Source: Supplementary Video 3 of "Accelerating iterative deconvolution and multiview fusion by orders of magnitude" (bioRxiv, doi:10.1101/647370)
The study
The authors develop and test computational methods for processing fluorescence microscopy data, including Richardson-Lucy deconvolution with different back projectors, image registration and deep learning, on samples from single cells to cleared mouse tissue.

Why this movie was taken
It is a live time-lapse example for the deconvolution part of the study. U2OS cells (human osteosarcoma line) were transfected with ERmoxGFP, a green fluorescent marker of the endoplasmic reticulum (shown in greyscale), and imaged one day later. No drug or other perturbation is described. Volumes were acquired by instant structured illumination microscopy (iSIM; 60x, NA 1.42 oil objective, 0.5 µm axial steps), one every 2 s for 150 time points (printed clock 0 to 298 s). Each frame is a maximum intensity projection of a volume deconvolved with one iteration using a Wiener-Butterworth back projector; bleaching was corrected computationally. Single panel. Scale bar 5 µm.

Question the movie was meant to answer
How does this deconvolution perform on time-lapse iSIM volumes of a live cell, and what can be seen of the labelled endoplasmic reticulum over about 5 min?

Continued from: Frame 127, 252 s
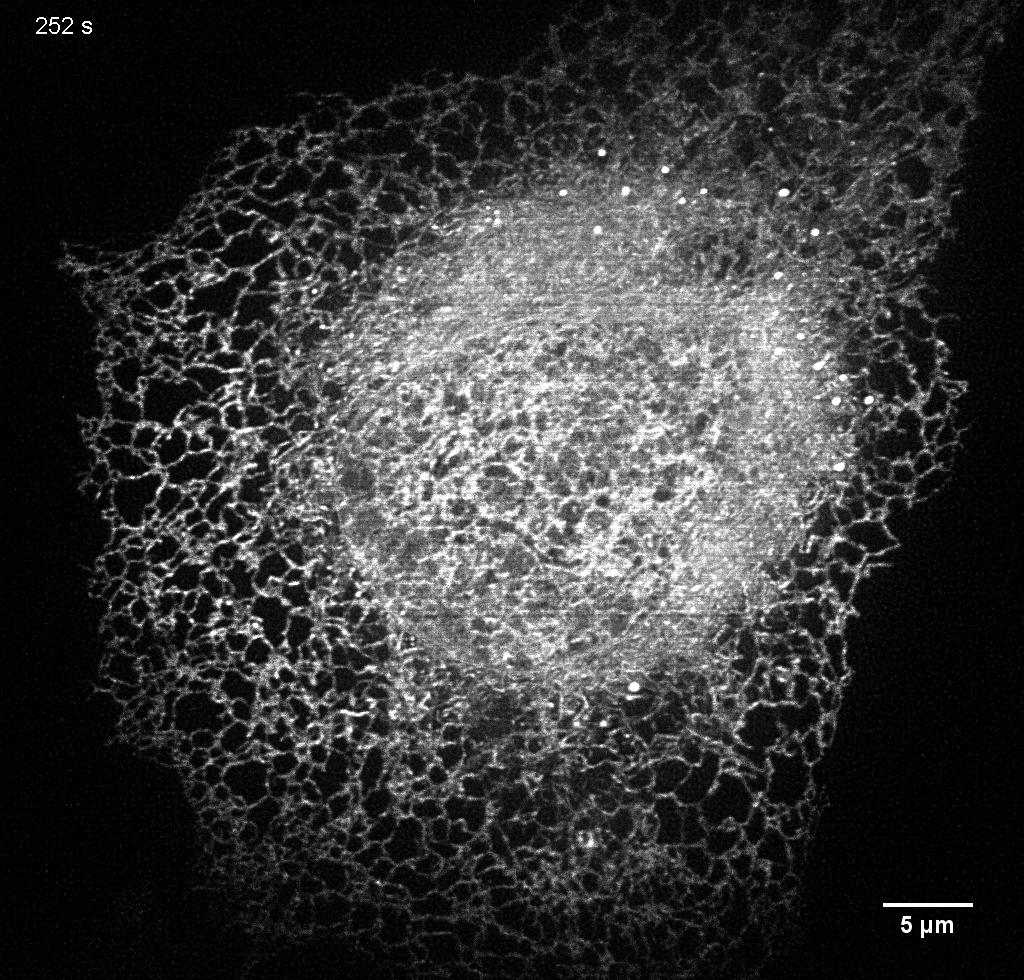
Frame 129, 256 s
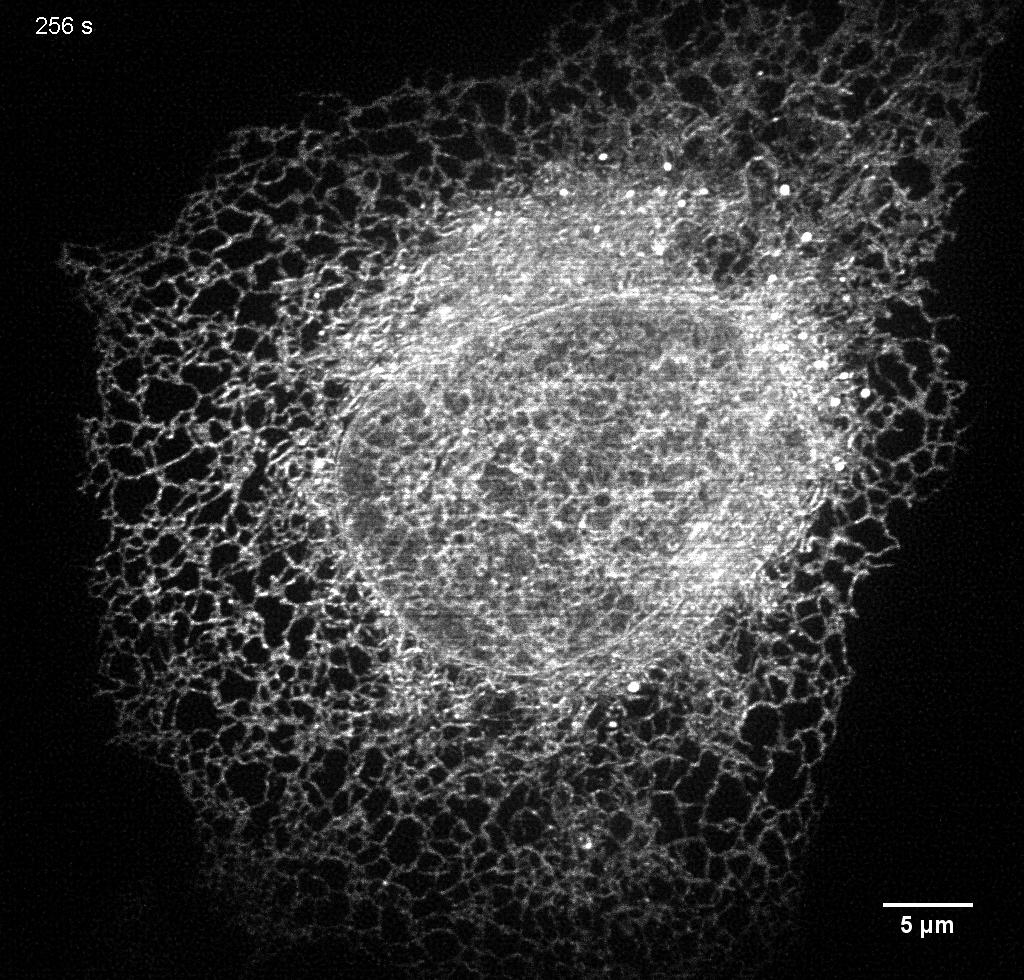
The ER around the nucleus is probably being sampled higher again, in one quick step, with no sign of being rebuilt. By 254 s the nuclear envelope rim returns, the flanking perinuclear ER brightens and the mesh across the nucleus loses contrast; this state largely holds at 256 s. The short strand near the nucleus's upper end returns with the rim, again as expected if it lies above that mesh. The ER-poor area darkens too, but tubules still cross it.

The puncta also occupy different heights. A bright body appears beside the ER-poor area at 254 s and stays, while another above the nucleus dims, so sudden appearance or loss here need not mean formation or fusion.

A hairpin-shaped tubule about 2.5 µm long stands out above the ER-poor area by 256 s. It could be ER curving around an unlabelled organelle, or a tubule moving into view. Polygons beyond the nucleus's far side widen again, probably by link loss or junction sliding, while the margin and largest punctum hardly move.

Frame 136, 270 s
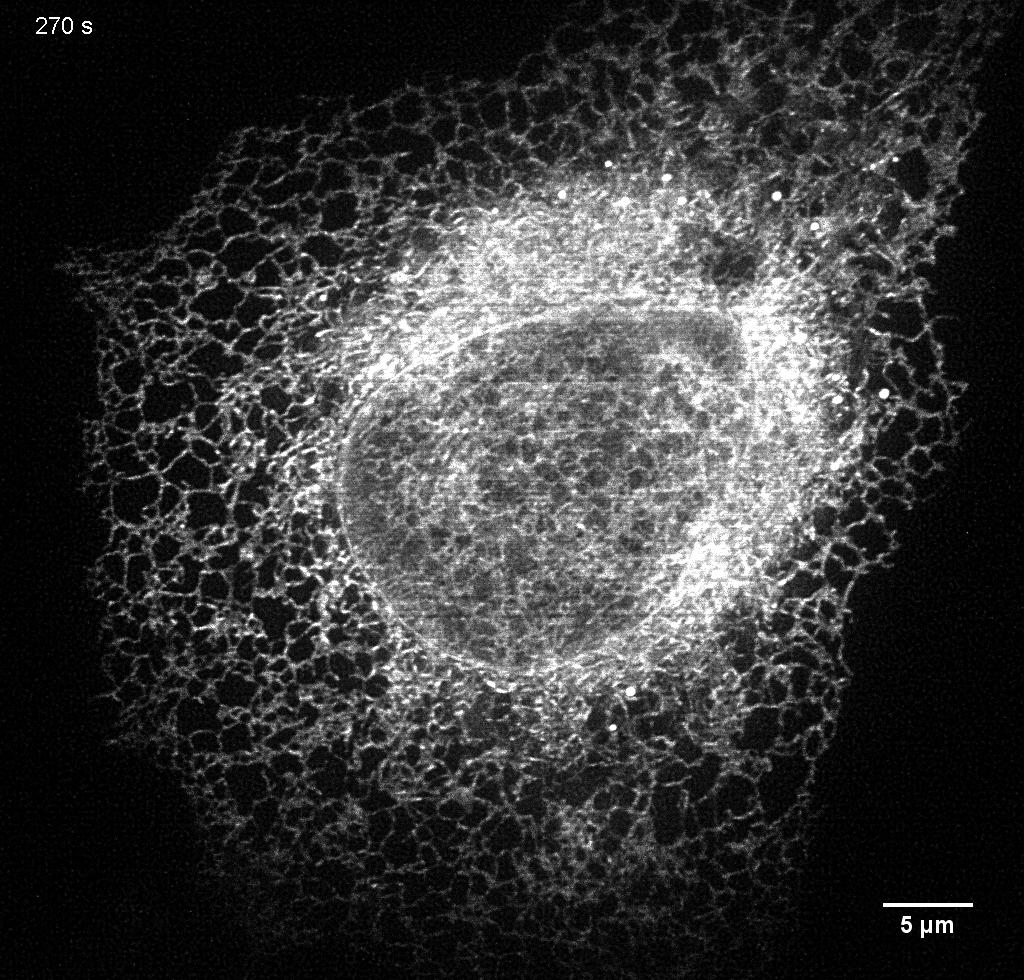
The ER around the nucleus is probably being sampled at rising and falling depths again. The nuclear envelope rim nearly vanishes by 258 s, is clear at 264 s, fades at 266 s, then becomes very sharp within the last 2 s step. Flanking perinuclear ER brightens and the mesh across the nucleus weakens, as earlier steps upward predict. The strand near the nucleus's upper end now appears as a broad curved band, which fits an envelope fold or ER above the nucleus. A punctum far below the nucleus dims as the rim sharpens, so it probably lies low in the cell.

The hairpin tubule is no longer distinct by 270 s, so a stable wrap around an organelle is less likely, though depth confounds this. Beyond the nucleus's far side, the wide rounded polygon is divided into smaller ones by newly formed or displaced tubules, while the margin holds.

One bright punctum there moves about 1 µm toward the cell edge, mostly between 260 and 266 s, then pauses, consistent with intermittent transport. The largest punctum shifts only about 0.3 µm.

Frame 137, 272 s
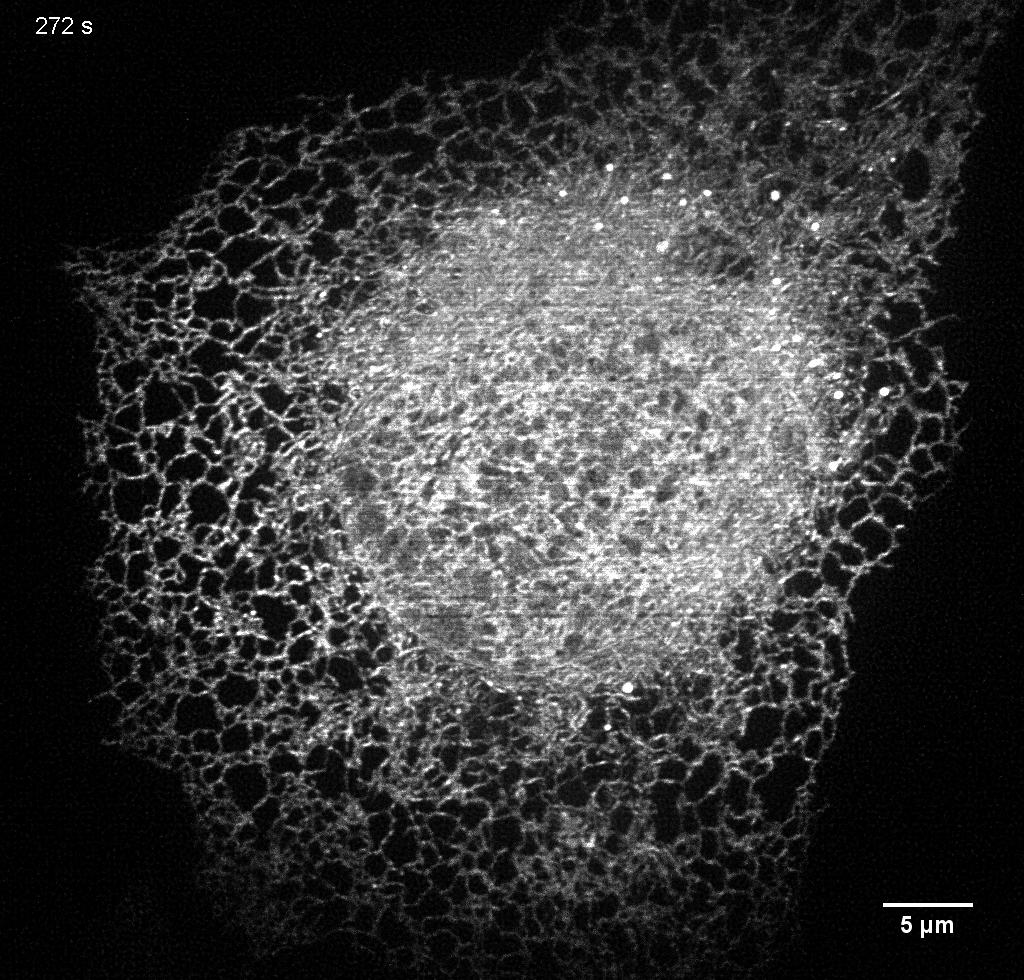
The ER around the nucleus is probably being sampled abruptly lower, reversing the upward step seen at 270 s. Within 2 s the nuclear envelope rim almost vanishes except for a faint arc along its lower edge. The mesh across the nucleus brightens into small gaps and short tubules, the flanking perinuclear ER loses contrast, and the periphery below the nucleus sharpens. Remodelling this much membrane in one step is implausible. The broad curved band near the nucleus's upper end disappears with the rim, again as expected of a fold or ER above the lower mesh. Slanted tubules cross the ER-poor area, so its contents differ with height.

Several puncta stand out above the nucleus, probably unmasked or brought into focus rather than newly formed. The largest punctum shifts only about 0.3 µm, while its small neighbour dims, suggesting they lie at different heights.

Most large peripheral polygons keep their layout. A thin tubule projecting beyond the margin on the nucleus's far side is visible again; it was present at 266–268 s and missing only at 270 s, so it returned with depth and did not grow out. Its return places it low in the cell, as expected of ER in the thin edge near the coverslip.

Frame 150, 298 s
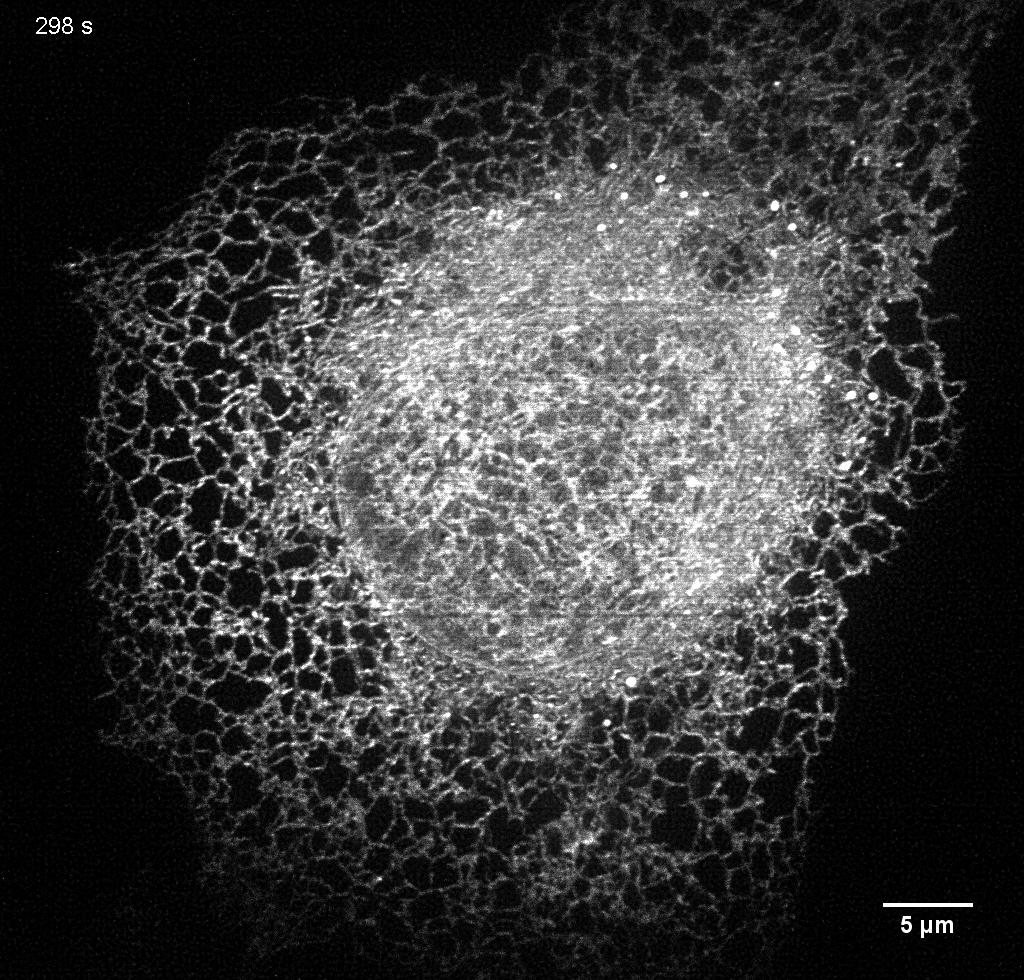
The ER ends the movie much as it began, a connected network whose individual links keep changing. The upper-right clearing, still about 4 µm² at 294 s, is mostly filled by fine mesh at 298 s, through tubule extension and fusion or tubules entering focus. Below the nucleus some gaps fill while another opens nearer the cell edge. The margin barely moves, and the thin tubule projecting there persists.

The nuclear envelope rim returns by 276 s, then partly fades as the mesh beneath strengthens, probably another shift in depth. The slanted tubules in the ER-poor area give way to small rounded polygons by 298 s with part of the rim still visible, so some of this is probably local rewiring. That area is now brighter than at any time in the first four minutes, and it had already filled in when the rim was sharpest, so tubules have probably accumulated there. The mesh across the nucleus is also stronger than at the start, but it was faint again at 270 s, so slow change in sampled depth may explain most of that.

Above the nucleus, one punctum moves about 0.7 µm toward its neighbour between 280 and 284 s, then slows, consistent with a short motor-driven run. The largest punctum shifts only about 0.3 µm, and its small neighbour brightens again, so its earlier dimming was not loss.

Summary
The ER in this U2OS cell behaves as a steady-state network: its links turn over while overall connectivity and the cell margin hold nearly constant. ERmoxGFP shows a dense perinuclear ER grading into peripheral tubules that enclose polygons, mostly 0.5–1.5 µm across and at most about 3.5 µm long. Beside the nucleus, two polygons merged by 30 s as the tubule between them folded against the far wall. A free-ended tubule then swung across and divided the space by 46 s, sliding junctions widened a neighbouring space to about 3.5 µm by 78 s, and the region was subdivided again by 116 s. A larger clearing near the upper-right corner grew from about 78 to 116 s, was crossed by tubules from about 138 s, shrank and reopened twice, and mostly filled at 298 s. In other work, such networks are described as a balance between tension-driven junction sliding and new tubule growth (PMC11494354), with atlastins fusing the tips; the frames show the movements, not the forces or proteins. Bright puncta alternated pauses with short movements. The largest ran about 2.4 µm toward the nucleus at 110–114 s, near 0.6 µm/s, then stayed within about 1.5 µm. Rapid reversals in the nuclear envelope rim (such as 164–166 and 270–272 s) probably reflect changes in imaged depth rather than membrane remodelling.

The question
The movie answers this partly. Deconvolved volumes resolve individual peripheral tubules, three-way junctions and polygons throughout (0, 116, 174, 222 and 298 s), so link gain and loss can be followed for 5 min with no sign of widespread ER fragmentation. A volume every 2 s is fast enough to show the route of some events: a tubule reaching across (8–10 and 36–46 s), a link sliding aside (28–30 s) and a junction sliding (64–76 s). In denser mesh, routes stay unclear. Perinuclear ER stays crowded in projection, so sheets and packed tubules cannot be separated. Grain rises through the movie, even outside the cell, probably because bleaching correction rescales a weaker signal. Without raw data, another back projector or ground truth beside it, this movie cannot show how much the deconvolution improves resolution or accuracy.

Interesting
First, one tubule beside the nucleus ends blindly from 22 to 172 s with its tip fixed to within a few tenths of a micrometre, while the mesh around it is redrawn; it then joins another tubule at that spot. The fixed tip is fairly certain. It may be pinned to a microtubule, the plasma membrane or an organelle, as pinning is known to slow ER rearrangement (PMC11494354), but nothing here labels the anchor. Co-labelling these partners would test it.

Second, the ER-poor area beyond the nucleus persists for 5 min. Fine strands cross it from the start and it fills further late on, even at moments when the rim is equally sharp (68, 166, 270 s). It could be a Golgi, centrosomal or lysosomal region that the ER interweaves. Its persistence and filling are fairly certain, its identity a guess; co-labelling these organelles would test it.

Third, a polygonal ER mesh strengthens across the nucleus whenever the envelope rim fades (116, 222 s). It probably lies beneath the nucleus, perhaps confined against the adherent surface; I am moderately confident. The rim's loss from a projection is puzzling unless the sampled depth range or contrast shifts. Inspecting individual planes, with a separate lamin label and focus locking, would test this.

The puncta also move largely independently and at times converge (140–152 s). They may be marker-containing vesicles, perhaps lysosomes receiving ER, or aggregates; lysosome and microtubule labels, with brief nocodazole treatment, would help.

